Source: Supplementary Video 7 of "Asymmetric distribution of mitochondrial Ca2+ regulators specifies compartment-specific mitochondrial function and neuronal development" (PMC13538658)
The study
The authors image calcium inside mitochondria of axons and dendrites of cultured mouse cortical pyramidal neurons, and test the roles of proteins that carry calcium into or out of mitochondria.

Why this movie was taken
It tests NCLX, a mitochondrial Na+/Ca2+ exchanger, in dendrites. Neurons were electroporated at E15.5 and filmed live at 15-21 days in vitro. Top: control (scrambled shRNA, shScramble); bottom: NCLX knockdown (shNCLX). Left: mito-jGCaMP8m, a calcium sensor in the mitochondrial matrix (brighter when calcium rises), in false colour with no colour key. Right: intensity plots against time, with different intensity scales. Neurons receive 10 electrical pulses at 10 Hz from a nearby glass electrode; the moment of stimulation is not marked. Low-dose TTX suppresses spontaneous activity. Images every 0.5 s; the plot axes run from 0 to 3 min 15 s. Scale bar length is not stated.

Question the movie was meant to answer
How does calcium in dendritic mitochondria change over time around stimulation, and does NCLX knockdown alter this?

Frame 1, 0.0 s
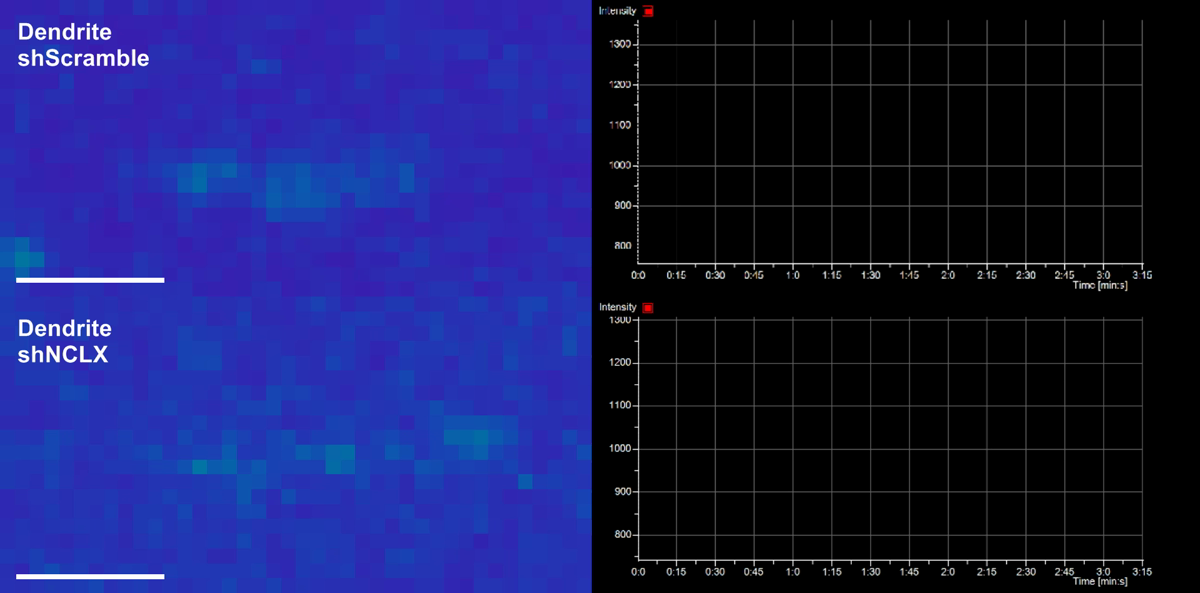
Dendritic mitochondria in these cortical pyramidal neurons take up calcium when activity raises it around them. In neurons generally, spikes and synaptic input open calcium channels in the dendritic membrane, and the ER can release stored calcium beside mitochondria. The ER seems essential here: in this study's companion recordings, dendrites given CPA, which stops the ER refilling, show no mitochondrial response to a second train. The strongly negative matrix voltage drives calcium through the uniporter (MCU), whose gatekeeper subunits keep it mostly shut while calcium outside is low. Matrix calcium can stimulate dehydrogenases and so match ATP supply to demand. Phosphate buffers much of it, and NCLX returns it to the cytosol in exchange for sodium. If NCLX is the main exit here, its knockdown should mostly slow recovery after the ten-pulse train, and perhaps raise resting calcium. If other routes dominate, such as TMEM65, whose loss reduces sodium-dependent release from mouse brain mitochondria (PMC13254257), the decay should change little.

Both dendrites now look close to rest, with matrix calcium low: mito-jGCaMP8m is only slightly above background, in a short, broken row of mitochondria in the control and in a few separate spots in the knockdown. TTX probably helps keep them quiet. The knockdown mitochondria are not obviously brighter, but sensor expression and mitochondrial content also set this dim signal, so one frame cannot show that resting calcium is equal. Neither trace has begun, so there is no response to judge yet.

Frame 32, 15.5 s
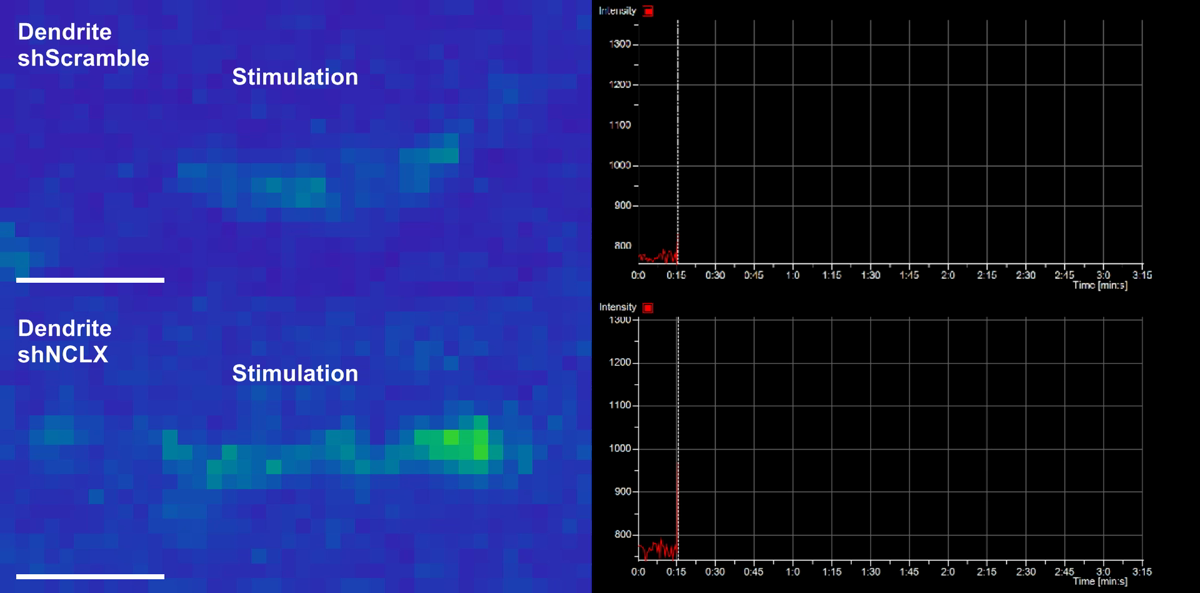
The stimulus train has just reached both dendrites, and their mitochondria are beginning to take up calcium. For about 15 s before it, matrix calcium stayed low, both traces flickering near 750–790, so neither dendrite shows a large spontaneous event or steady drift. The similar raw baselines give no hint of calcium overload without NCLX, though they are not calibrated.

At the "Stimulation" label, the knockdown trace jumps to roughly 950, and its scattered spots become a nearly continuous row, brightest at one end. Control mitochondria rise only slightly, with one at the far end emerging from background. Such a fast, widespread onset fits cytosolic calcium rising along the dendrite and opening MCU.

The knockdown's larger first step need not mean lost efflux. A one-second train sampled every 0.5 s could catch the two cells at different phases, and calcium entry, MCU or sensor level may differ. Peak and decay will be more informative about NCLX.

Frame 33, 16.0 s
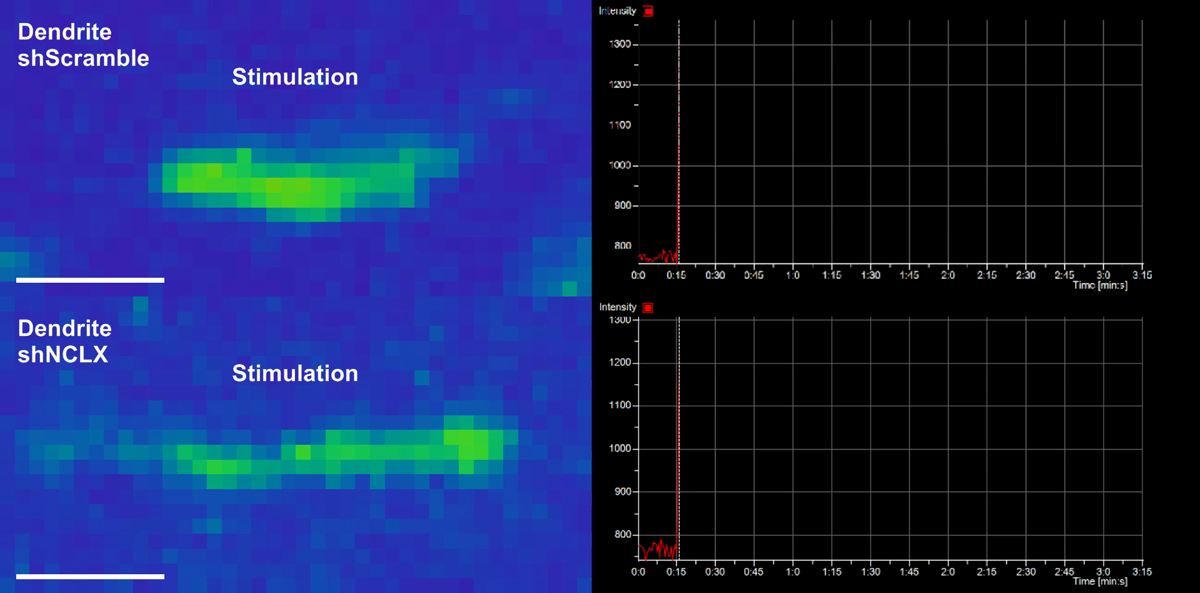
Control mitochondria are now taking up calcium quickly and have overtaken the knockdown. In half a second the control's faint, patchy row becomes a continuous bright stretch, and its trace climbs from about 830 to 1315. The knockdown, which started first, adds less in this step, rising from about 965 to 1215. This supports reading the knockdown's head start as a difference in timing, not in NCLX.

The knockdown mitochondria are still loading: the bright end changes little while the dimmer stretch beside it fills in, and a faint outlying segment also rises. Neighbouring mitochondria probably differ in local calcium supply, MCU or sensor content.

Influx evidently far outpaces removal in both dendrites, as expected if the train has opened MCU. NCLX exchange is generally much slower than this, so its loss should hardly affect the upstroke. The steep control rise also shows that intact NCLX does not prevent loading. Neither peak nor decay is visible yet.

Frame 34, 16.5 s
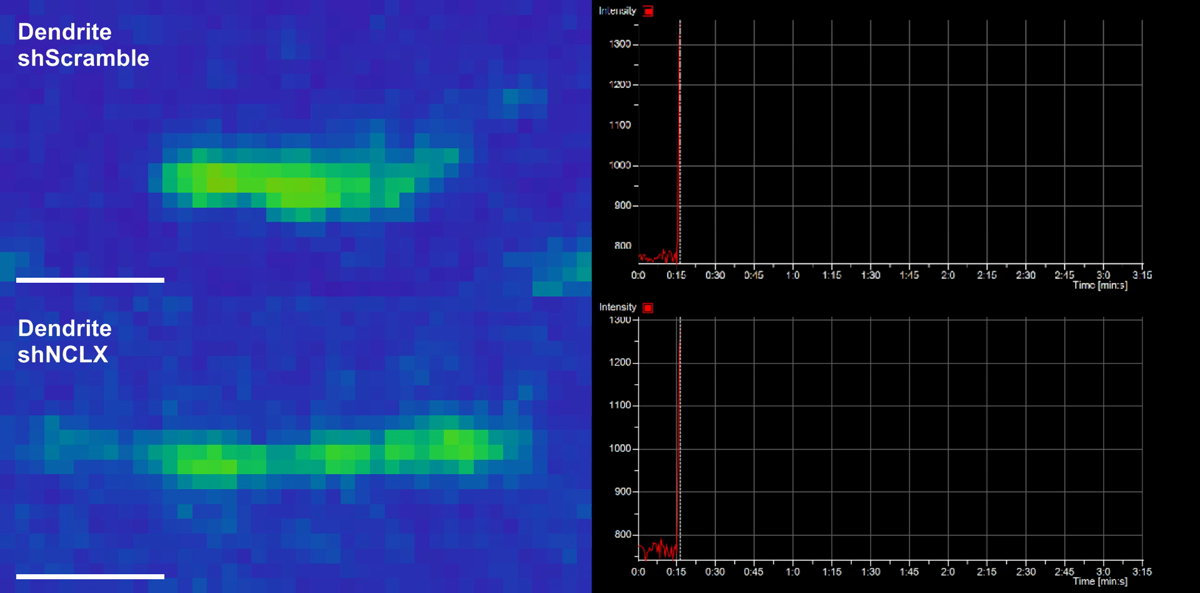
The mitochondria of both dendrites keep their calcium load as the train ends: the "Stimulation" label has gone, yet neither row dims overall. Control mitochondria still gain a little, their two brightest stretches broadening and merging, but this step is much smaller than the last one. Knockdown mitochondria fill in at one end and in the middle, leaving three bright clusters with slightly dimmer links. Some of that unevenness is within pixel noise.

Uptake is probably slowing toward a plateau as cytosolic calcium begins to fall and MCU closes again, with residual cytosolic calcium feeding the last gains. Matrix buffering or partial sensor saturation could also flatten the rise. The traces stand far above baseline, but the time cursor obscures their tops, so I would not compare peaks.

Control mitochondria, with NCLX, hold their load just as the knockdown does, so efflux has not visibly overtaken influx in either. The decay must now separate them.

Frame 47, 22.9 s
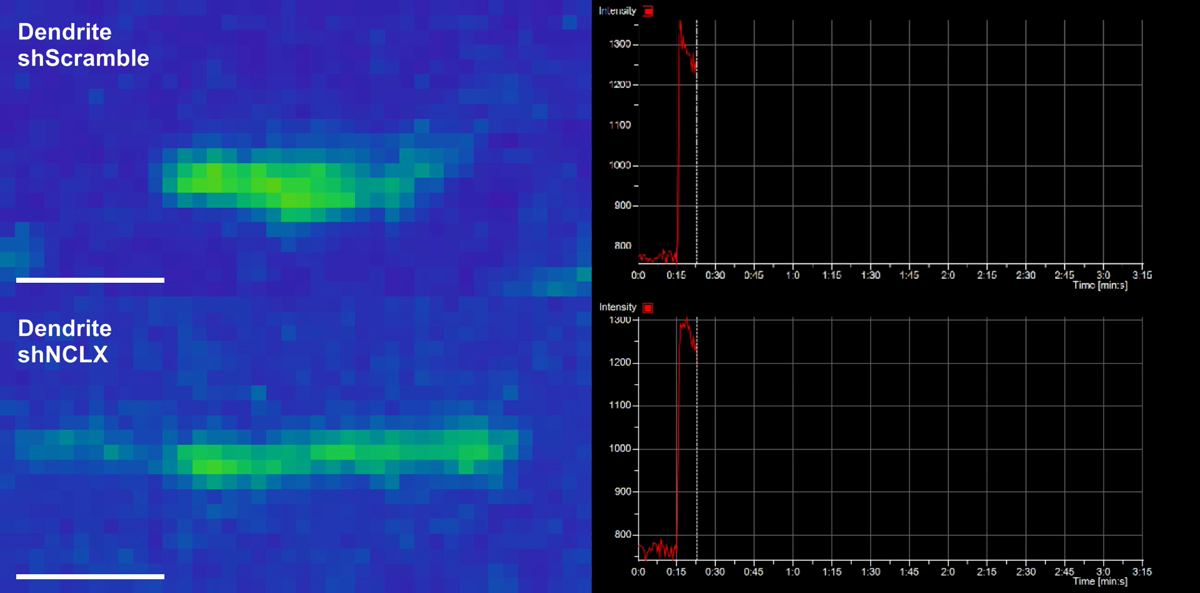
Calcium removal has now overtaken uptake in the mitochondria of both dendrites, at nearly the same time. Control matrix calcium touches about 1355 for only a sample or so at the end of the train, then sits near 1300 until about 18.5 s. The knockdown mitochondria sit near 1290–1300 until about 19 s. Both then fall, to roughly 1250 in the control and 1230 in the knockdown. Both rows dim along their length yet remain far above rest. The control has lost nearly a fifth of its rise if counted from the brief peak, but only about a tenth if counted from the level that followed it, much like the knockdown.

A hold of two or three seconds could mean that calcium from the cytosol or ER still feeds uptake while exporters work, or that the sensor is partly saturated. It is not a sign of lost NCLX, because the control holds too, and in companion recordings untreated dendrites can hold or even gain matrix calcium for several seconds after the train. The early fall is at least as steep in the knockdown, so calcium is probably leaving by residual NCLX or another route, or being buffered by phosphate. With one dendrite each, the later decay must decide.

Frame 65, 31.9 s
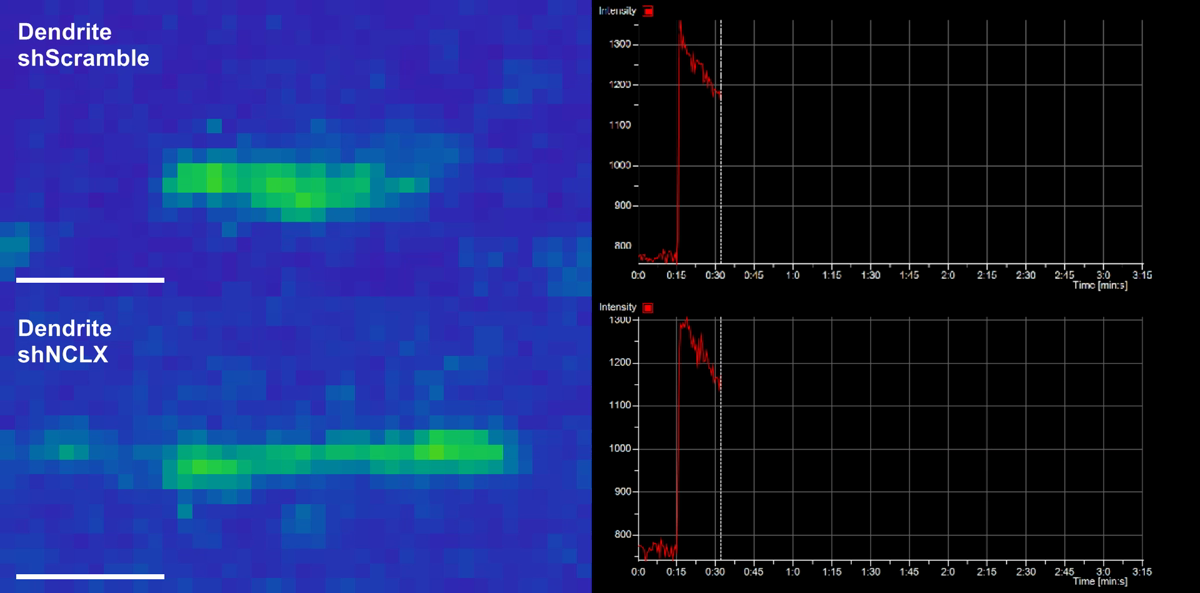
The mitochondria of both dendrites keep losing calcium slowly, and at closely similar rates. Control matrix calcium falls from about 1250 to 1175 and the knockdown's from about 1230 to 1155, leaving each with roughly 70% of its peak rise. Dips and rebounds along both falls are probably mostly noise.

So far NCLX does not appear to set the pace of removal in this dendrite. Residual NCLX, another sodium-dependent route such as TMEM65, a proton-coupled exchanger such as TMBIM5 (PMC9724676), or phosphate buffering could lower free matrix calcium instead. Bleaching is unlikely to explain the fall, because the baselines before stimulation were flat.

About 15 s after a one-second train, both rows remain bright along their length, so the matrix carries a calcium signal that far outlasts the stimulation and could prolong dehydrogenase activation. The later tail may still separate the two.

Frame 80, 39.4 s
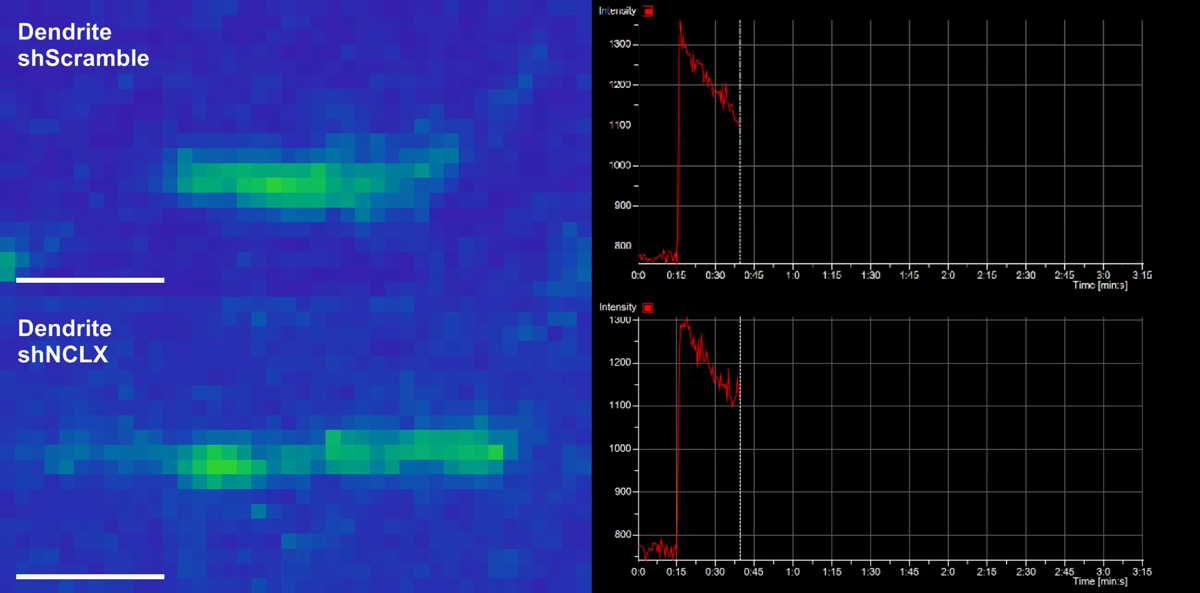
Control mitochondria keep clearing calcium at an undiminished pace, while the knockdown's clearance slows. Control matrix calcium falls from about 1175 to 1110, leaving roughly 55–60% of its peak rise, and its brightest stretch shrinks and dims. The knockdown falls only from about 1155 to 1120, swinging between roughly 1100 and 1185 on the way, so its mitochondria keep about two-thirds of their rise and stay bright in two clusters. Having matched the control until now, they clear at less than half its rate over these few seconds.

This small separation is in the direction expected if NCLX extrudes calcium during the slow phase, but the knockdown's swings are about as large as the gap, so it is only a hint. The rebound near the end is probably noise rather than renewed uptake, since no sustained rise appears along the row. Slow release from phosphate-bound calcium could also prolong either tail.

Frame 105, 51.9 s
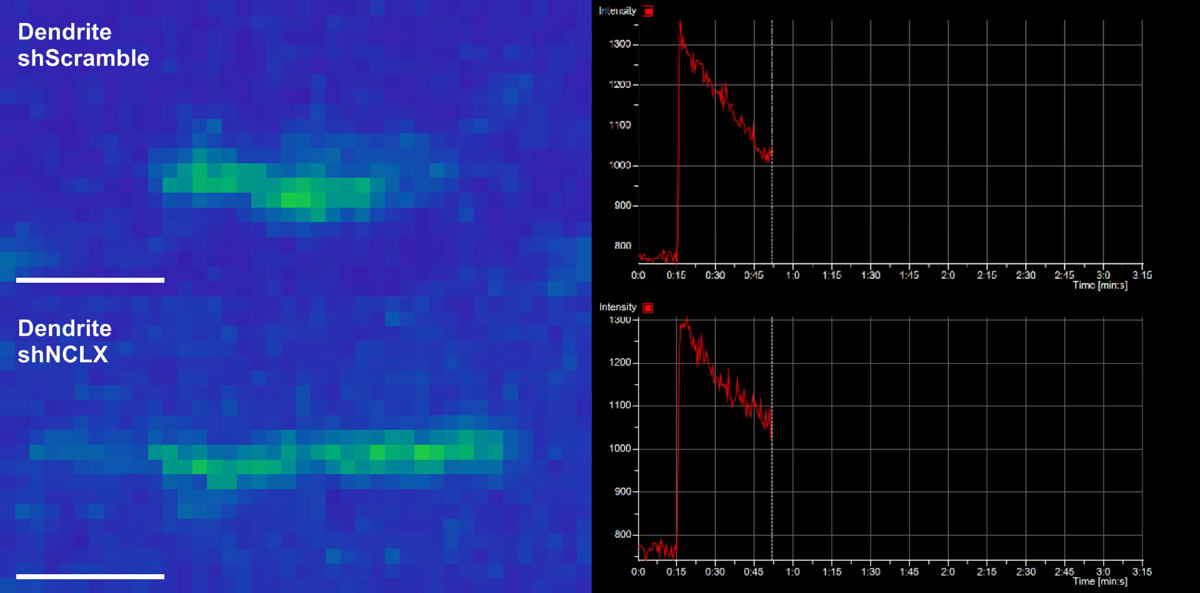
Mitochondria in both dendrites keep clearing calcium, and the knockdown now falls clearly behind. Control matrix calcium falls from about 1110 to 1020, leaving some 40–45% of its peak rise, while the knockdown falls from about 1120 to 1060, leaving roughly 55%. Relative to their peaks, the control loses about 16% over these 12 s and the knockdown about 11%, so the gap widens from roughly 8 to 13 points. The slower pace hinted at last time is therefore more than one noisy swing. Control mitochondria dim toward one end and leave two brighter stretches. The knockdown row stays nearly continuous, its brightest spots flickering from place to place.

Since its early drop, control calcium has fallen almost linearly. An exporter working near its maximum rate, or phosphate steadily releasing stored calcium, could produce that, as could sensor nonlinearity. Loss of NCLX may slow removal here, but untreated dendrites in companion recordings also differ widely in how fast they clear. The knockdown's continued clearance points to residual NCLX or another exit.

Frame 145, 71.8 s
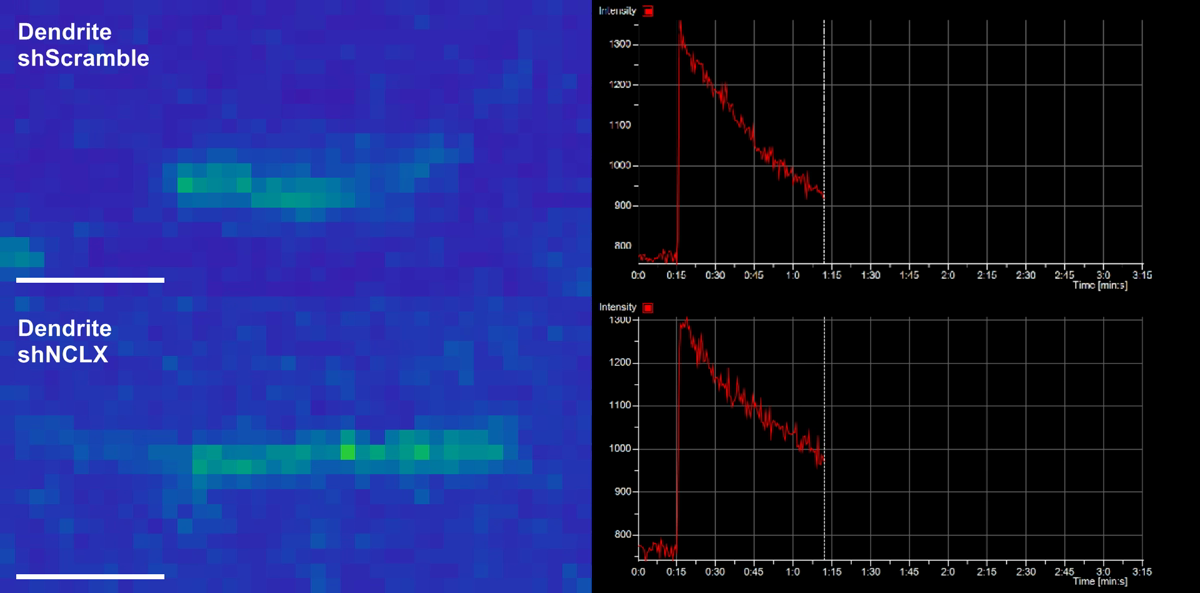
Matrix calcium keeps falling in both dendrites, but the control's pace has roughly halved while the knockdown's is nearly unchanged. Control calcium drops from about 1020 to 925, leaving roughly a quarter of its peak rise, and its mitochondria dim to two modest stretches. The knockdown falls from about 1060 to 975, keeping nearly 40%, and its row stays almost continuous; its brightest spots still come and go like noise.

The control's fall now clearly bends after its almost linear stretch. Export that runs near its maximum while the load is high and then slows as free calcium drops would fit, although buffering and sensor nonlinearity also shape the curve.

Both lose similar amounts, so the gap stops widening, but the control loses its share from a smaller remainder and its proportional clearance is somewhat faster. An NCLX contribution could explain that, but so could differences between two single dendrites. The knockdown's continued recovery still points to residual NCLX or another exit.

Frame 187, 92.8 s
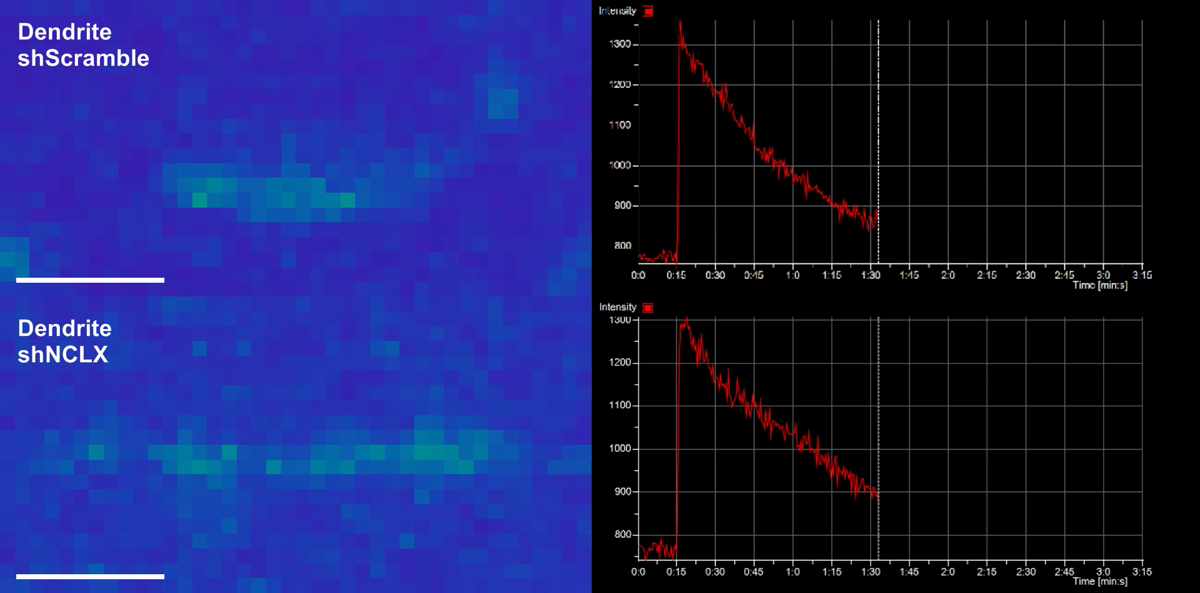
Matrix calcium is approaching rest in both dendrites, and the knockdown is closing part of its gap with the control. Control calcium falls from about 925 to 865, leaving roughly 15% of its peak rise, while the knockdown falls from about 975 to 895, leaving nearly a quarter. Each dendrite thus clears around 40% of what remained, so the faster proportional clearance I gave the control last time no longer holds. Both rows of mitochondria dim along their length and start to break up into faint patches, without any one stretch holding its load.

The control's tail flattens as its load shrinks, as expected when export follows free calcium or phosphate-bound calcium is slowly released. The knockdown's decline stays nearly straight, with no high plateau, so loss of NCLX has not trapped calcium in this dendrite. Residual NCLX or another route such as TMBIM5 could carry it out, though this movie cannot distinguish them or show how complete the knockdown is.

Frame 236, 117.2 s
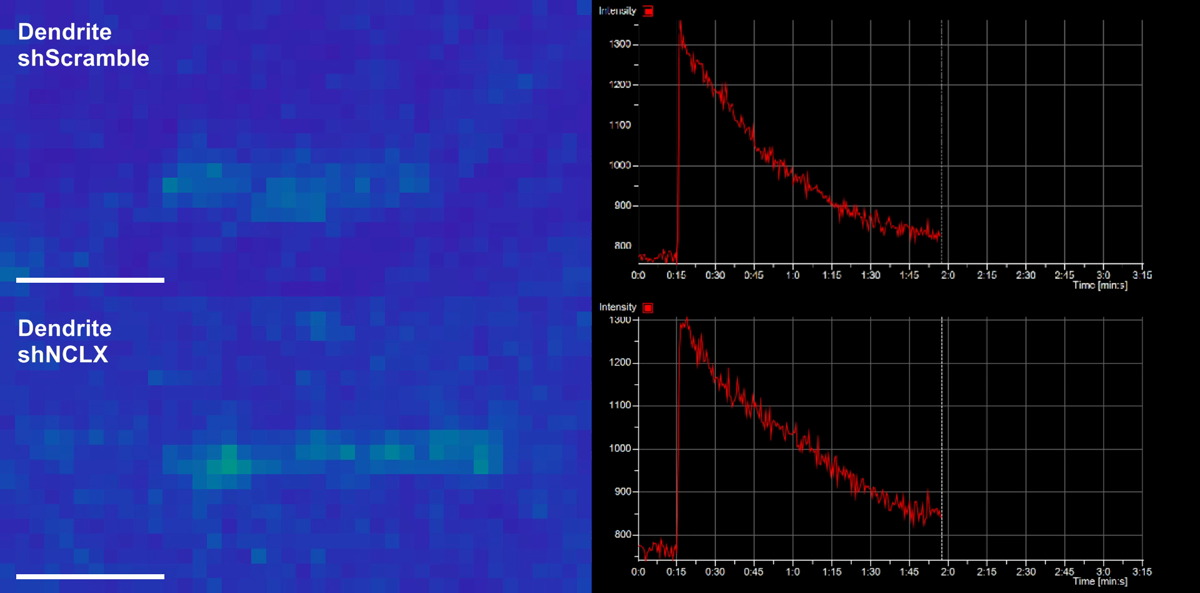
Mitochondria in both dendrites are clearing the last of their calcium, and the knockdown's recovery now bends as the control's did earlier. Control matrix calcium eases from about 865 to 830, leaving roughly 10% of its peak rise. The knockdown falls from about 895 to 850, mostly before 105 s, and then hovers between roughly 825 and 900, keeping about 15%. The nearly straight decline I described last time therefore no longer holds. A brief brightening toward one end of the knockdown row, with an upward spike in its trace near 112 s, fades within about two seconds, so it is probably noise rather than renewed uptake.

Both tails fit export slowing as free calcium falls, perhaps with phosphate still releasing some. The knockdown's small excess could reflect weaker NCLX, but it is close to its noise. Its near-complete recovery again suggests that residual NCLX or another exit is sufficient in this dendrite.

